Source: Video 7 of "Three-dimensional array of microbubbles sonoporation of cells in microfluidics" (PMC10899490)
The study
The authors built a PDMS microfluidic channel (800 µm wide, 200 µm high) with small cavities in its side walls and top that trap air as microbubbles about 65 µm across. An ultrasound transducer (97.5 kHz) makes the bubbles oscillate, and the authors test how this affects suspended human 293T cells and their membranes.

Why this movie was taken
It belongs to the cell experiments and concerns a protocol in which ultrasound exposure includes a brief pause. Left panel, labelled "Top microbubble"; right panel, labelled "Side wall microbubble". White dashed lines appear to mark the bubble outlines and, on the right, the channel wall. Red/orange is probably propidium iodide, which fluoresces after entering cells with permeable membranes and binding nucleic acid; the movie's stain is not stated. Scale bar 20 µm. The drive voltage, frame interval and times of ultrasound on and off are not given.

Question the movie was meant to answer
How does the arrangement of cells near top and side wall microbubbles behave when ultrasound exposure includes a brief pause?

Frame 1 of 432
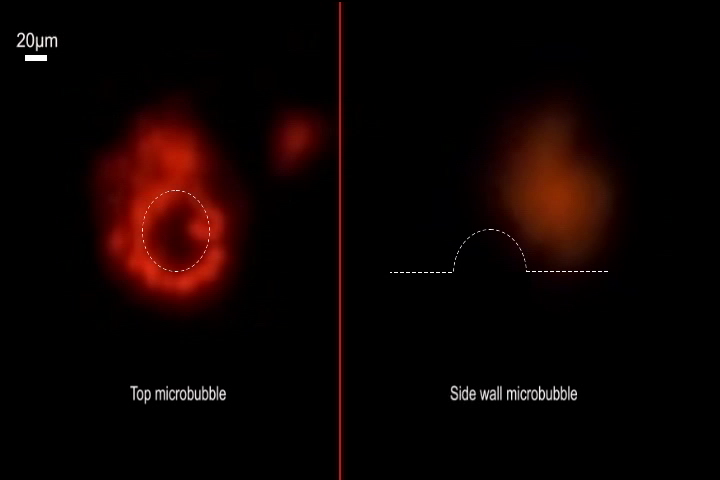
Suspended 293T cells, round and detached from any surface, share this channel with air bubbles trapped in its wall and roof. In a similar device with side wall bubbles, an oscillating bubble attracts nearby cells by secondary radiation force and drives paired microstreaming vortices, and cells were released when the drive was switched off (PMC6724477). Close to the bubble, shear can open transient pores in the plasma membrane. If the stain is propidium iodide, it is normally excluded, and it brightens on binding RNA and DNA after entering through such pores or through the leaky membrane of a dead cell. The movie's caption says a brief pause lets the cells mix more evenly. A pause should also show whether continued acoustic forcing holds the cells, or whether they stick to one another or to the bubble.

At the start, stained cells are already gathered at both bubbles. Around the top bubble they form a crowded, lumpy collar with a darker centre, plus a thicker mass on one side, and a separate patch of signal lies farther off. At the side wall bubble the signal is a smooth cloud beside the cap, with no cells resolved; they may be circulating there or lie out of focus. This arrangement suggests earlier or ongoing trapping, but one frame cannot show whether ultrasound is on, or whether sonication made these cells permeable.

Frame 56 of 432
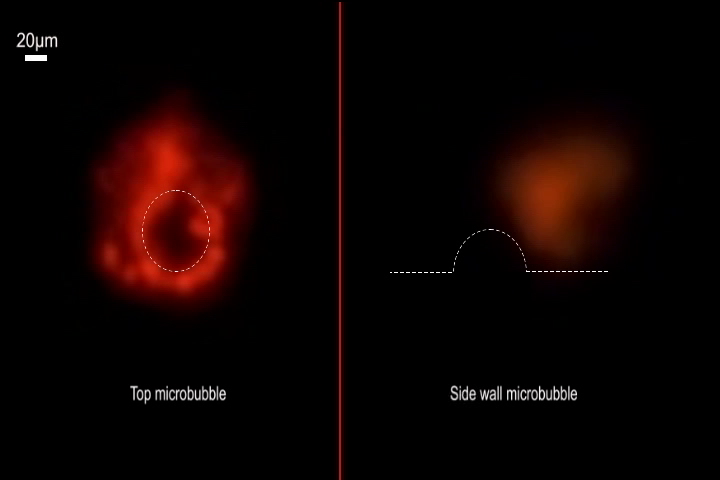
The top bubble is still collecting cells. The separate patch, about 28 µm across and so probably a small clump, drifts inward but slows almost to a stop about 70 µm from the rim. It then draws out toward the collar, jumps about 13 µm closer between two views and joins it. Secondary radiation force, which steepens near a bubble, could explain the late pull, but a smooth attraction would not explain the stall. Uneven streaming, or contact with a strand of collar cells reaching outward, probably contributes. Ultrasound is probably on.

The collar behaves as two populations. Cells on the bubble's rim, including one projecting over its edge, keep their places, so they are pinned by the acoustic force or stuck to the bubble or roof. Outer cells keep shifting, and a fresh lobe now sits on the flank where the patch merged, as expected if they are held more loosely and moved by streaming.

The side wall cluster holds its shape for most of the interval, then broadens abruptly along the wall's direction while staying beside the cap. It may be turning as a loose clump or rearranging under altered flow; the frames cannot tell which.

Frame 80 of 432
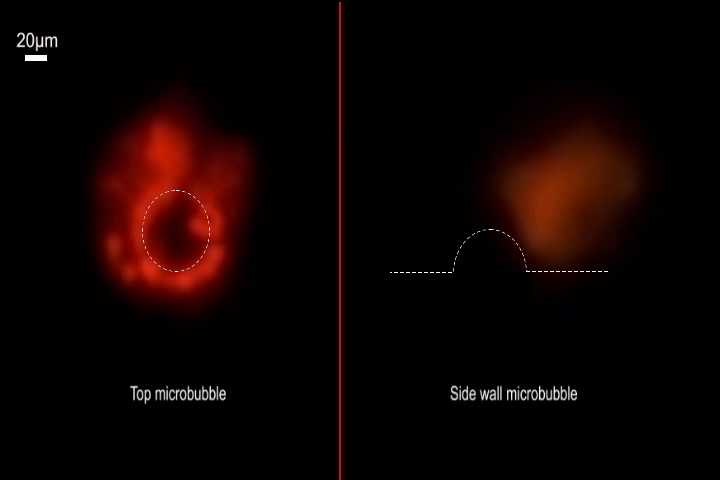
Ultrasound is probably still on, because cells at both bubbles keep moving without leaving. The side wall cells opened into an arc around a dimmer centre, spread along the wall, drew into a tilted clump, rounded up, and now again resemble the wedge they formed at the start. This recurrence beside the cap favours turning in a microstreaming vortex over a single rearrangement, with the clump tumbling and its cells probably shifting too. Steady channel flow would be expected to carry a loose clump away. Blur and sparse sampling hide the direction and rate of turning.

At the top bubble, the outer mass swings to one side and back, and ends as a compact lump with a notch beside it, while the rim cells, including the one projecting over the edge, barely move. This strengthens the idea of a held inner ring and a stirred outer layer. The side wall signal brightens and dims as the clump changes shape, so it cannot be read as dye uptake.

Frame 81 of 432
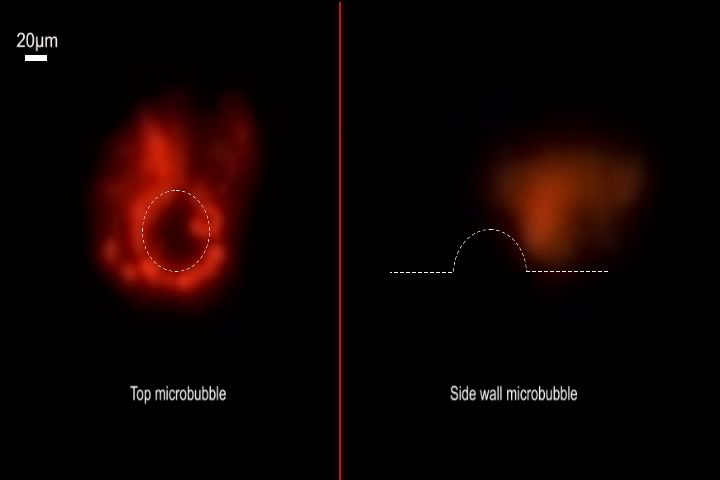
The loosely held outer cells rearrange in a single frame step while the inner ring stays put, so stirring around both bubbles probably continues. At the top bubble, the compact outer lump draws out into a tapering streak that still reaches the rim. The faint cells on the opposite flank extend outward by about 20 µm, one or two cell diameters, leaving a deeper gap between two limbs. Rim cells, including the one projecting over the edge, hold their positions, which rules out a shift of the whole field. Two limbs flanking a gap would suit paired streaming vortices, but I am guessing, since no circulation is visible.

The side wall clump settles about 5 µm nearer the wall and flattens along it, while its narrow end stays beside the cap. It may be finishing a tumble, or being pulled in more strongly.

Outward spread at the top bubble could suggest release, but the side wall clump moves inward in the same step, so a pause shared by both bubbles is not supported here.

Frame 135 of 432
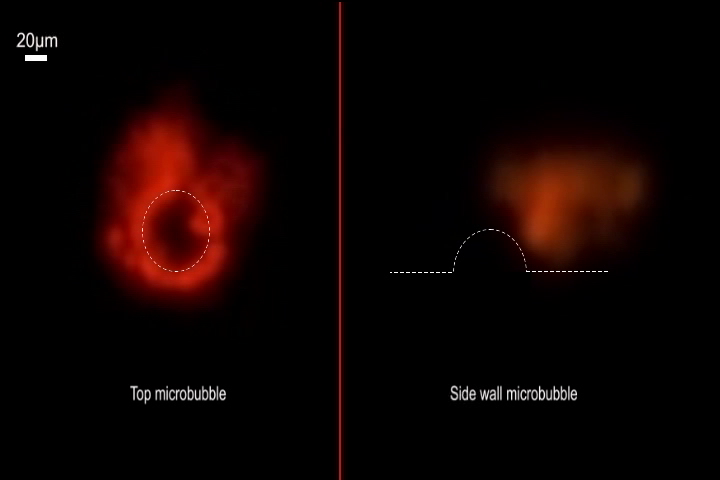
The top bubble's outer cells are still being stirred, while the side wall clump has almost stopped changing shape. At the top bubble, the fainter limb folds back toward the rim, then repeatedly swings out and in, so the gap beside the main mass closes and reopens. The rim cells, including the one projecting over the edge, stay put. This back-and-forth without net loss argues against release. It fits outer cells tethered to the collar or recirculating in unsteady microstreaming, with ultrasound probably still on there.

Beside the side wall cap, the clump keeps its narrow base against the wall near the bubble and its broad end in the channel, so its tumbling has stopped. Its bright core and dimmer lobes also keep their places from view to view, so cells circulating within a steady outline are unlikely. The cells are probably held together as one body, by the acoustic force, adhesion or both. A pause in driving is possible if the two panels were not recorded together, but then the top bubble's continued stirring would not bear on it.

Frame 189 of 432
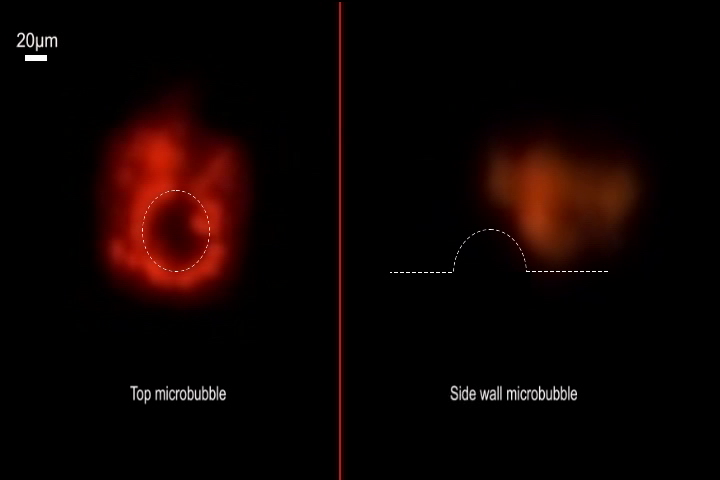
The top bubble still holds its crowd without visible gain or loss, and its outer cells keep being stirred, so ultrasound is probably still on there. The fainter limb spreads and tightens several times, then ends as a narrower, brighter strand angled toward the rim, with the gap beside the main mass reopened. Cells may have been drawn into a file by inflow, or simply turned into better focus. A bright cell on the opposite flank shifts along the collar by about one cell diameter, while the cell projecting over the bubble's edge stays put. Holding therefore probably weakens within a cell or two of the rim.

The side wall clump makes one modest rearrangement early on, its outer end thickening toward the wall, then nearly keeps that form. Cells that move together and then settle suit a cohesive clump in weak or steady streaming. Neither cluster disperses, so no release marks a pause; a pause survived by adhesion remains possible, especially at the side wall.

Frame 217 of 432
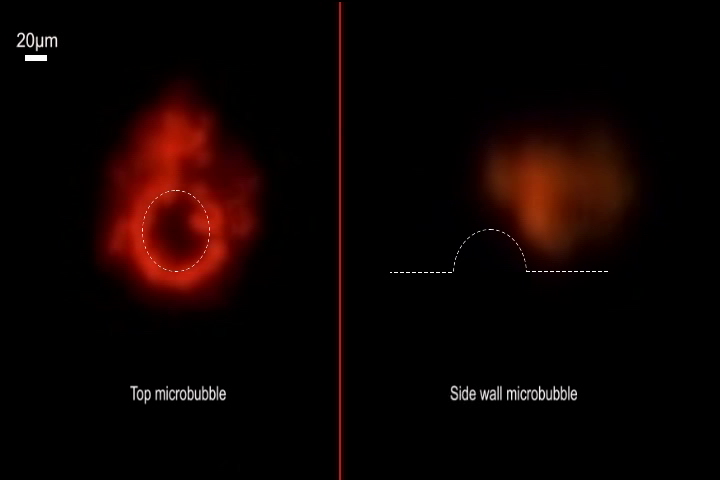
The top bubble's outer cells now shift around the collar instead of only swinging back and forth, so streaming is probably still driving them. The fainter limb fans out, then slides along the flank until it lies beside the rim, slowly at first and faster toward the end. In the last step the main mass also leans the same way, clockwise in this view, and narrows into a grainier peak. Rim cells, including the one projecting over the edge, stay put, so the outer layer slips past a held inner ring. The shared direction hints at circulation around the bubble, which fits this better than my earlier guess of paired vortices, though the arc is short.

The side wall clump, still for the whole interval, moves in that same last step: its outer end rounds and dims, and it rises about 5 µm away from the wall. Because the clump had been motionless while the top bubble's cells kept moving, a move by both at once points to a change they share. Weaker driving, as at the start of a pause, would loosen the clump's hold on the wall. No cells visibly escape.

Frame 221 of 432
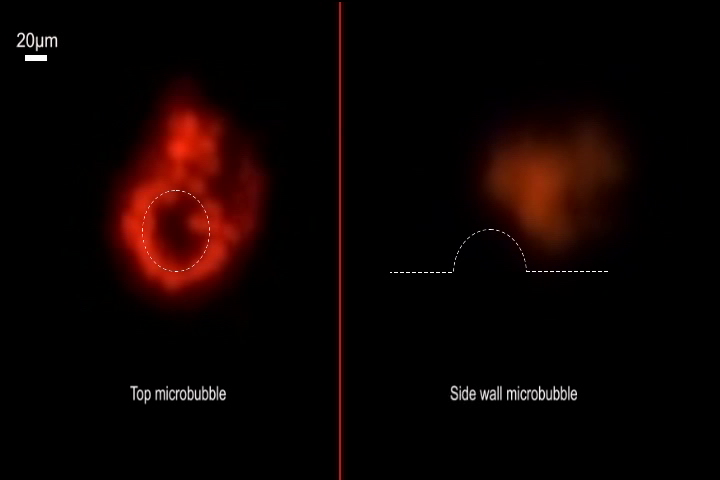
Attraction to both bubbles has probably weakened, as expected if a pause is beginning. The top bubble's outer cells barely move at first, then rearrange in one jump, the largest so far. The loose limb's haze gives way to separate cells packed beside the ring, and the main mass becomes a bright, grainy lump on a thinner neck without drawing closer to the rim, while faint cells on the opposite flank thin into a strip. Cells blurred by fast motion would look sharper once they slow, though a change of focus could do the same. The cell projecting over the bubble's edge stays put.

The side wall clump lifts another 6 µm from the wall in the same jump, leaving its lower edge about 16 µm clear of it, and a notch separates its main body from a faint outer lobe. Movement away from the wall fits loss of attraction better than a restart. The two panels therefore probably share one recording and one change in driving, although no label marks it. Neither cluster disperses.

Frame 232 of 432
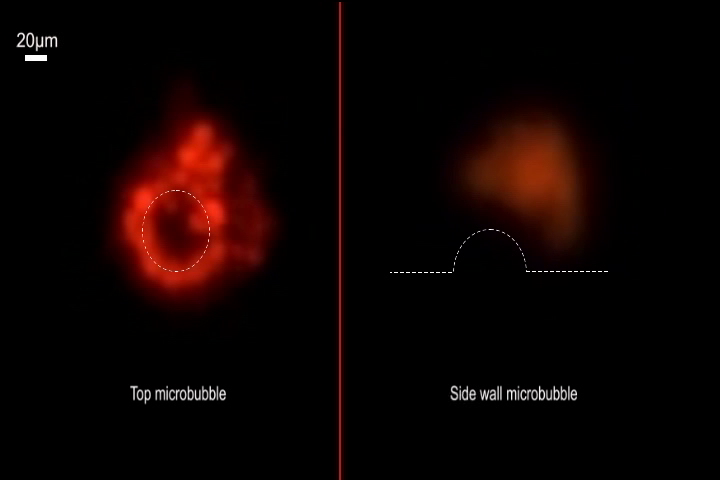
The top bubble's outer cells move in small steps that can be followed from view to view, so the flow around them has probably slowed. The main mass leans further clockwise and settles about 10 µm closer to the rim, while the faint cells on the neighbouring flank shift along the collar in the same direction and spread outward by the end. Drift of one sense on two sides fits weak circulation around the bubble, perhaps left over from earlier streaming, although no cell completes a circuit. The cell projecting over the bubble's edge stays within a few micrometres. Rim cells beside it and on the opposite side look brighter and better resolved, probably through packing, slower motion or focus rather than new dye entry.

The side wall clump first closes its notch, then swings into a wedge, with one corner reaching over the cap and another trailing toward the wall. It now stands about 20 µm clear of the wall. A clump that turns freely away from its support, without breaking up, is cohesive and no longer pressed to the wall. A pause, or at least weaker driving, is the likelier reading; neither cluster disperses.

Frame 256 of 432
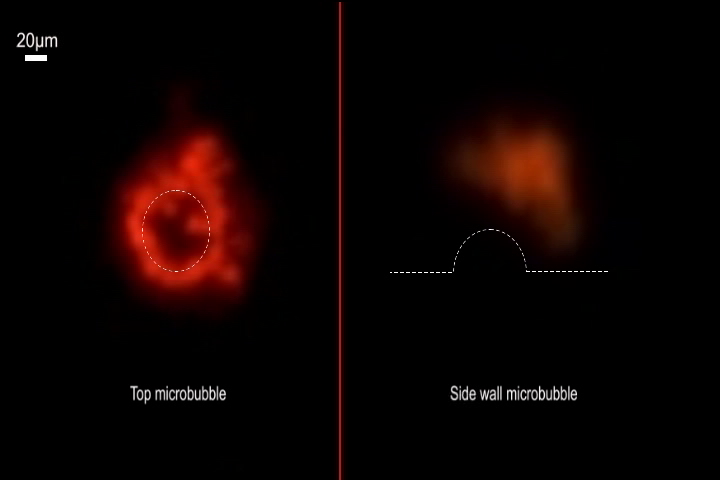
The top bubble's cells are now the steadiest they have been, with individual cells keeping their identity from view to view, so a pause or much weaker driving is probably continuing. What motion remains is a slow clockwise slide. A bright rim cell travels along the ring on that flank and joins a compact lump farther clockwise, so ring cells are less fixed than they were. The lump touches the rim, separates slightly and ends close against it, as if loosely held. The main mass settles about 12 µm nearer the rim, and a small spot stands inside the bubble outline, where cells may be drifting beneath the bubble. The cell projecting over the opposite edge stays close to its place.

The side wall clump remains about 20 µm clear of the wall. It keeps its wedge form for most of the interval with a more ragged outer edge, then narrows around a brighter core, its tail still pointing toward the wall. Neither crowd disperses, so cohesion or adhesion, in nearly still fluid, appears enough to keep cells together for this long.

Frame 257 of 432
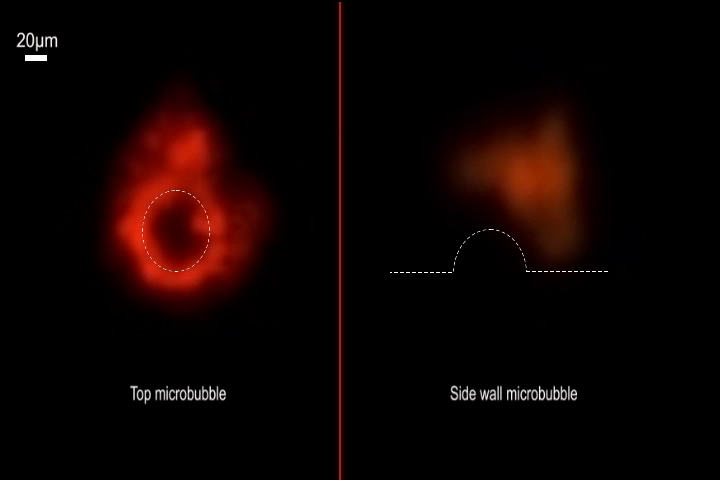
Attraction and stirring have probably resumed at both bubbles, as expected at the end of a pause. In a single step the top bubble's outer cells leave their resolved positions and spread back into a diffuse layer: the main mass swings counterclockwise, signal refills the flank it had vacated, and the compact lump downstream vanishes into haze farther back. Cells moving fast enough to blur would look like this. The small spot inside the bubble outline disappears, so a cell that had drifted beneath the bubble was probably swept back to the ring, while the cell projecting over the opposite edge stays put.

The side wall clump drops toward the wall in the same step, its lower edge going from about 20 to 10 µm away, and its tail broadens against the wall while a lobe extends into the channel. Return toward the wall is the reverse of the earlier lift, so it fits restored attraction rather than release. No label gives the drive state, so this remains an inference.

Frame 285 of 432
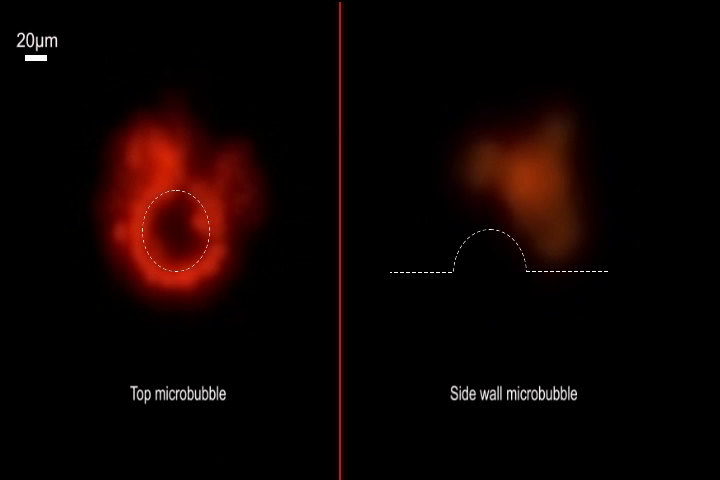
The top bubble's outer cells are being stirred again and drift counterclockwise on two sides of the held ring, in the opposite sense to the slide seen while they were slow. They have returned to the diffuse layer and two-limbed shape of the first half of the movie. The main mass leans over in the first third of the interval, swings partly back, then leans again. The faint cells on the neighbouring flank gather into a lobe that moves the same way and reopens a gap beside the mass. Unsteady streaming that rocks cells tethered to the collar fits these reversals better than steady circulation. The cell projecting over the bubble's edge stays put, while one on the opposite flank stands slightly apart from the ring by the end, probably less tightly held.

The side wall clump draws in its channel-side lobe early, then almost stops changing, its tail about 9 µm from the wall. A still clump close to the wall beside continued stirring at the top bubble suggests that driving presses it into a stable position; cohesion or adhesion probably helps.

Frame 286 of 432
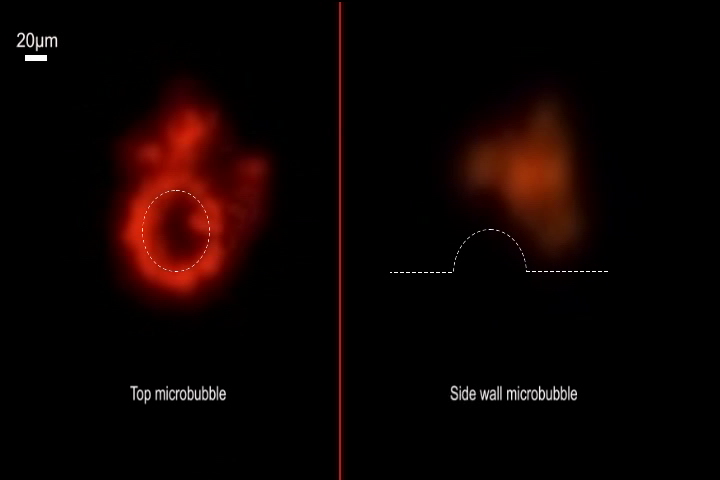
Attraction has probably weakened again at both bubbles, as if a second pause is starting. In one step the top bubble's haze resolves into separate cells and its outer cells stand farther out: the main mass jumps from its counterclockwise lean to a narrow column reaching about 10 µm farther from the rim, leaving one cell or small clump apart on its trailing side. The fainter limb on the neighbouring flank thins beside the ring and extends about 15 µm, with a spot brightening at its tip. Outer cells that had been circulating may simply have been caught where they were. The ring looks more even, and the cell that stood off the opposite flank is no longer separate, so it probably slid into the ring. The cell projecting over the bubble's edge stays put.

The side wall clump lifts by about 5 µm in the same step, its lower edge going from 9 to 15 µm off the wall, and its outer end lengthens into the channel. This repeats the earlier lift, again together with the top bubble, so a shared drop in driving is likely. Neither cluster disperses.

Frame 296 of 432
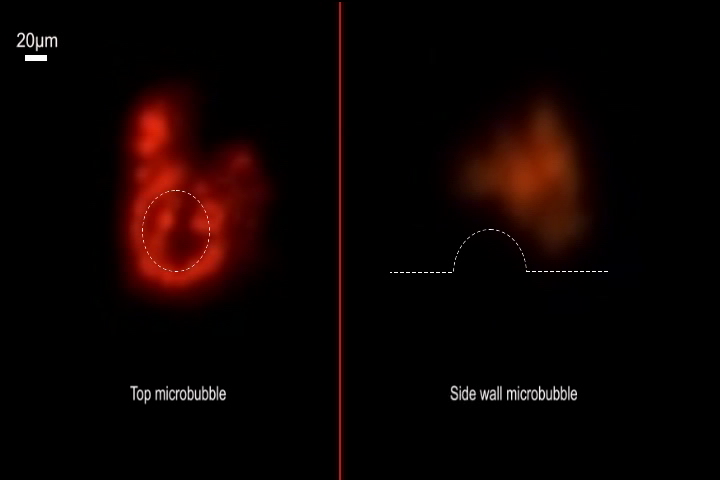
The top bubble's outer cells swing counterclockwise while remaining resolved and attached to the collar, so they are probably drifting in slower flow rather than being stirred hard. The main mass first rounds into a lump on a neck in one jump, then leans over in two further steps and ends as a narrow, brighter column. The small clump that stood apart now lies against the column's base. On the neighbouring flank, the limb's tip cell comes closer to the ring, then moves outward in the same sense, deepening the gap.

The ring's evenness was brief. Its far side thins as a cell appears inside the bubble outline, near where one vanished when attraction last returned, and it stays there. If driving is weak, cells are no longer held at the rim and can slide beneath the bubble; better focus is another explanation. The projecting cell opposite still holds.

The side wall clump stays about 17 µm off the wall and only spreads its bright core into patches, so it is holding together without being pressed to the wall. The cells still move, so the fluid is not at rest, and reduced driving cannot be told from a full pause.

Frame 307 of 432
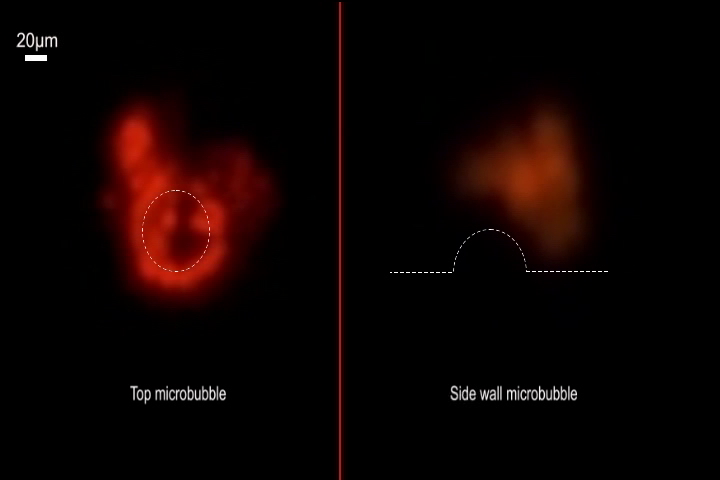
The top bubble's outer cells splay apart around the ring, so attraction is probably still weak. The main mass leans further counterclockwise in small steps, while the fainter limb first loses its pointed tip and fans clockwise, widening the gap, then swings partly back. These opposed motions fit neither a single circulation nor a common drift; locally different residual flow is more likely.

The small clump at the main mass's base disappears from there as a faint spot appears a cell or two farther along that flank, off the collar. If it is the same clump, it has been peeled from its neighbours, so contacts there are weak. The cell inside the bubble outline and the projecting cell opposite both stay put.

The side wall clump keeps its form and stays about 15 µm off the wall, so its cells are cohesive even without being pressed to it. Loosening at the top bubble and stand-off at the side wall both suit reduced driving or a pause, and the crowds survive it. The outer cells' continued movement means some flow remains.

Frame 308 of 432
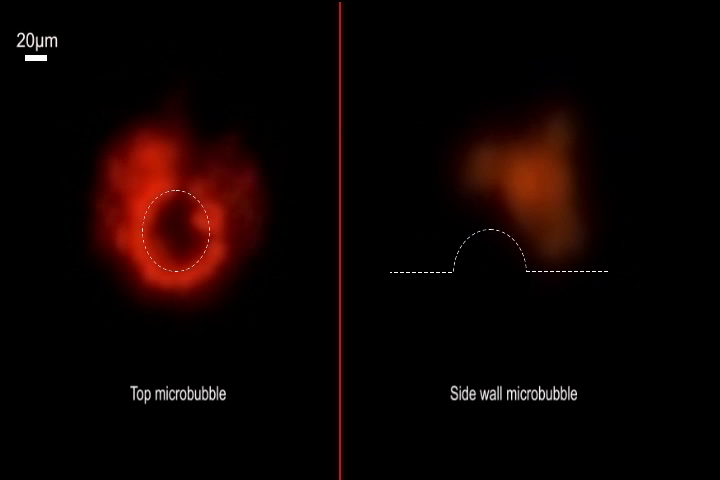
Attraction has probably been restored at both bubbles, as expected at the end of a second pause. The top bubble's outer cells collapse back toward the ring in one step. The main mass loses its leaning column and settles as a broad, diffuse heap, its outer end about 17 µm closer to the bubble, while its cells spread down the neighbouring flank over the place where the small clump had drifted off. That clump has probably been gathered back in. The fainter limb opposite draws in slightly, although a faint wisp now reaches outward from the heap.

The cell inside the bubble outline disappears as the ring on that side becomes smoother; it was probably swept back to the rim or left focus. The projecting cell still stays put.

The side wall clump drops back in the same step, its lower edge going from about 14 to 9 µm off the wall, and recovers almost exactly the position and shape it had before it lifted. Unsteady streaming at one bubble would not explain a reversible move at both, so a shared restart is the better reading, though the drive state is not labelled.

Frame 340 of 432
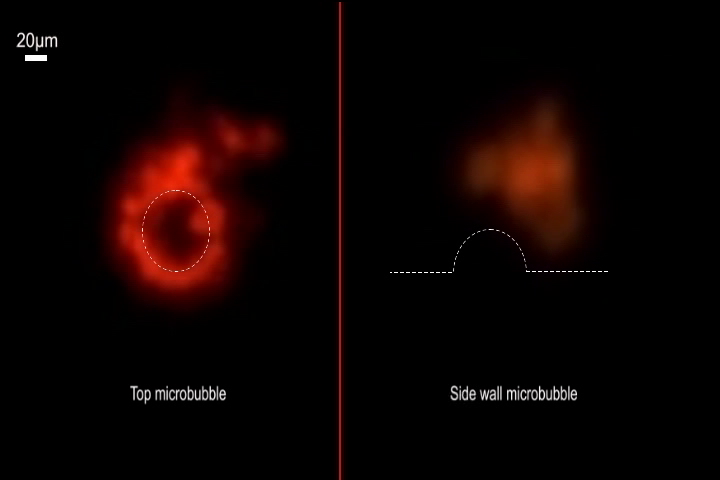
Driving has probably dropped again at the end of this interval, letting the loosest cells go. For most of it, the top bubble's main mass rocks clockwise overall, with small swings back, and the fainter limb opens and closes beside it, as expected under continued stirring. Then, in one late jump, the limb's diffuse cells vanish from that flank and a compact clump with two bright spots appears, its far spot about 75 µm off the rim, joined to the collar by faint signal at most. The limb's cells may have been caught at the outer end of their path, or pulled outward; newly arriving cells could look similar. The main mass is shorter, and the remaining collar resolves into a grainy, beaded ring. The projecting cell stays put.

The side wall clump, still until then, lifts in the same step, its lower edge going from about 10 to 17 µm off the wall, and its core becomes patchier. This is the same paired response seen twice before. Weaker driving would free outer cells while adhesion or packing keeps the ring and the clump together; a restart would not lift the clump.

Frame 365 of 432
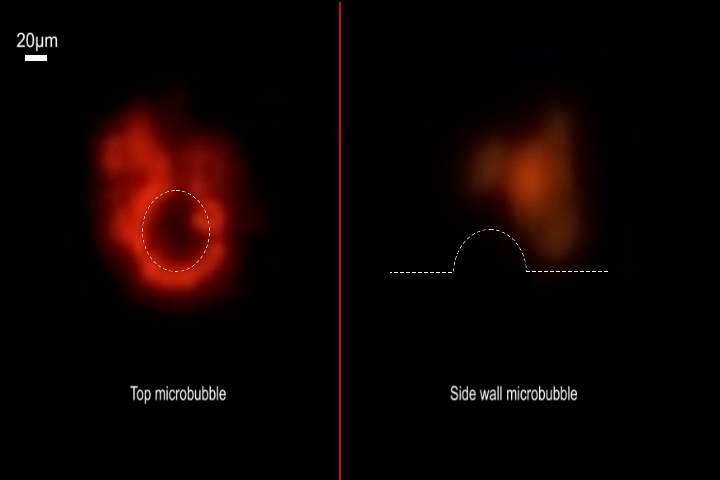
The top bubble recaptures its straying clump once attraction appears to return. For most of the interval the cells stay resolved. The clump first shows a beaded link to the collar, is drawn in beside the main mass, then swings out again as a thin arm with a bright tip about 74 µm off the rim. This in-and-out motion shows that some flow persists even while the side wall clump stands 17–19 µm off the wall, so driving may have been reduced rather than fully stopped.

In the last two steps the arm fades and the collar's beaded texture smooths out, as expected if cells move fast again. The main mass broadens and swings counterclockwise as a large lobe, and diffuse cells lie back along the ring on the other side of a reopened gap. The lower ring and the projecting cell keep their places.

The side wall clump drops in those same steps to about 9 µm off the wall and regains its earlier form, its core narrowing and its tail nearing the wall. A third reversible change, shared by both bubbles, makes a restart of driving likely. Neither crowd disperses.

